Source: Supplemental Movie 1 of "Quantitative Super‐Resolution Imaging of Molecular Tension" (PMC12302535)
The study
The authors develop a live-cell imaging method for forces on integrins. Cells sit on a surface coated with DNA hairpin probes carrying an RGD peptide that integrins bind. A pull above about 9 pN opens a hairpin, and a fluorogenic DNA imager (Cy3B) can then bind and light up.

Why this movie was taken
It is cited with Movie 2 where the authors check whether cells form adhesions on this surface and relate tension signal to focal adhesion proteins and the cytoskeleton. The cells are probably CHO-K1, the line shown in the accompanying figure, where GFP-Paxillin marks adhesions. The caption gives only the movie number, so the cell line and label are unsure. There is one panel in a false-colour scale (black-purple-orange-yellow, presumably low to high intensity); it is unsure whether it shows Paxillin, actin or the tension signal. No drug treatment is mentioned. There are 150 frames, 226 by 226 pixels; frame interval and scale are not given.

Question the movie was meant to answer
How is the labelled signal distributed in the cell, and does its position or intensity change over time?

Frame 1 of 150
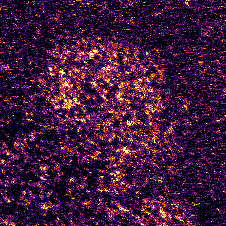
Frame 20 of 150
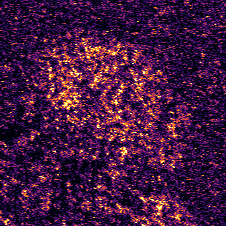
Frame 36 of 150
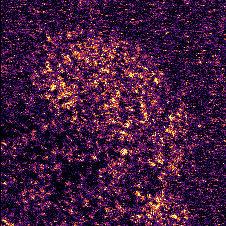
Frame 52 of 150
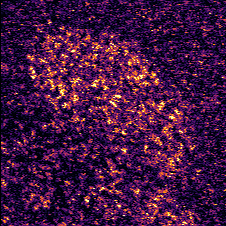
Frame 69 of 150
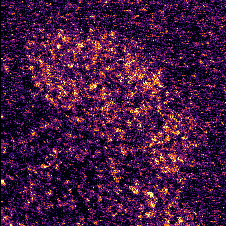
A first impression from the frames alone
The labelled zone starts well behind the cell edge and later nearly catches up with it. The frames show label advancing outward at both ends while the long free edge stays nearly fixed. From the earlier comparison with the companion movie, the gap between label and cell edge falls from about a tenth of the field width to about 3%. If the label is opened hairpins, the cell spreads first over ground that carries little load above about 9 pN, and integrins load there later, most visibly once protrusion slows. Inference: this lag could report the delay between membrane advance, integrin binding and clutch engagement, and it can be measured within one cell. Slow imager entry beneath newly spread membrane could give the same delay.

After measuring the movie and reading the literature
Integrin pulling lags behind a newly spread cell edge
In one cell filmed for 25 minutes, most newly covered patches of surface held the adhesion protein paxillin almost at once, but the signal for integrins pulling on the surface rose there only minutes later and in some patches stayed low to the end.

The decisive test, a permanently open hairpin in the same assay, is missing, and this is one cell. What follows is a description with a likely cause, not a demonstrated mechanism.

When a cell pushes its edge forward, adhesions form under fresh membrane. How soon do their integrins pull hard enough to open a 9 pN hairpin? Movie 1 matches the tension channel and Movie 2 the GFP-paxillin channel of the CHO-K1 cell in Fig 2a, taken every 10 s and registered to about 1.4 px.

The observation holds in 2 of 3 advancing sectors. Early, tension starts about 19 px (near 2 um) behind the paxillin edge at the left flank and lobe 2; late, the gaps are 8.8 and 2.0 px. The third sector stays near 8 px, and the stationary edge is at 3.4 px or less, so the method can return near zero. Catch-up in lobe 2 is partial: a higher threshold still gives 12.9 px.

Same-ground traces show this is not only geometry. Of 20 tiles newly covered in frames 1-30, paxillin reached half-maximum within 4 frames in 17, and tension reached a quarter of interior contrast later than paxillin in 18, median about 6 min. Three never reached a quarter and six never reached half. At equal paxillin brightness the rim carried less tension than deeper ground in 33 of 34 bins.

The speed interpretation is weaker. Lobe 2 fits: its edge stopped by about frame 16 and tension kept advancing. The left flank does not: early on its edge stood still with a 21 px gap, then tension jumped forward before the edge moved. Within sectors, gap and speed correlate with mixed sign, 9 of 18 negative. The matched deficit at the stationary rim means some of the gap is depth, not delay.

I favour slow maturation of load on new ground (about 55%). Imager entry fits poorly because the rim, nearest the supply, lights last. Imager binding adds perhaps 70 s by my estimate, but Table S2 omits this movie's settings. A lifted lamella remains possible; paxillin texture persists for 2 min, but contact was not imaged. Intensity is not force, since hard-pulled hairpins hold imager only briefly.

The paper shows the gap in Fig 2a without comment and does not measure it. Adhesion before force is known: in CHO-K1 paxillin leads traction by about 4 s at single adhesions, and adhesions mature once protrusion stops. New here is only a minutes-long, zone-level delay in one cell.

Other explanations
1. Slow imager entry under new membrane, about 10%. For: no open-hairpin control found in the paper. Against: imager arrives from the rim, so the rim should light first; the interior is lit throughout. The strip equals outside background, but out-of-focus light makes that weak.
2. Imager binding kinetics, about 10% as main cause. With kon about 3e4 per M per s (Fig 2c, 9-nt assumed) and 150 nM imager, a single open hairpin waits about 220 s for a first imager, but the population signal relaxes in about 70 s or less (about 7 frames; my arithmetic), against a median of 38 frames to quarter contrast. Table S2 gives no parameters for this confocal movie, so the rate is uncertain.
3. Thin or lifted lamella, about 15%. For: confocal GFP does not prove contact; fine paxillin-tension correlation is low in the early lobe 2 strip (0.31, 0.21) but also 0.33 late. Against: persistent puncta.
4. Depth only (a permanently low-tension rim that moves with the edge), about 5% as the whole story. For: the stationary rim and the top sector. Against: a gap that narrows in 2 sectors and, at fixed depth, tension that rises with age (0-4 px: 34 to 61; 8-12 px: 36 to 63); in the left flank at 0-8 px the rise is small (34-37 to 45-48).
5. Misregistration, drift, bleed-through, bleaching or scaling, under 5%: tension rises while paxillin falls.
6. Patchy probe, under 5%: the same pixels light later, though the 3 of 20 tiles that never reach a quarter leave local patches possible.

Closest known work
Nearest: PMC8009661 (passages opened): CHO-K1, paxillin-GFP and traction microscopy; paxillin precedes force onset by about 4 s at single nascent adhesions. Same order and cell type. Differs: onset at one adhesion in seconds, here rise of a zone-averaged hairpin signal over minutes; these are not the same quantity.
PMC2535565 (passages opened): adhesions form in the lamellipodium and the lamella boundary then advances to them. Same spatial logic, no tension probe; it slows flow within seconds.
PMC4167701 (passages opened): adhesions grow sideways after the lamellipodium stops; states maturation depends on myosin-driven force on entering the lamella.
PMC11345772 (passages opened): median loading rate 1.1 pN/s for a subset of integrins; bond lifetime 45.6 s.
PMC5109487 (passages): tension outside focal adhesions; no edge lag found. PMC11005741, PMC8097079 (keyword passages): no edge-to-tension lag found.
Left as new: a same-cell measurement of how long hairpin tension trails paxillin on newly covered ground. Its qualitative order is known.

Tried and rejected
Channel offset as cause. A static tension map under a moving edge. Current edge speed as the controlling variable: mixed sign within sectors, 9 of 18 negative. 'Gap closes most when protrusion slows': true in lobe 2 and late left flank, contradicted by the early left flank. 'Two orders of magnitude slower than known', used in my first draft, withdrawn because single-adhesion onset and zone rise are different quantities. Pooled half-rise of 108 frames replaced by tile counts, since 6 of 20 tiles never reach it. Error-function fits unstable late in lobe 2. Mid-edge newly covered sample too small (25 px; no tile). Fine paxillin-tension correlation does not rise consistently with time in the lobe 2 strip (0.31, 0.21, 0.68, 0.45, 0.33), so it does not support growing coupling.

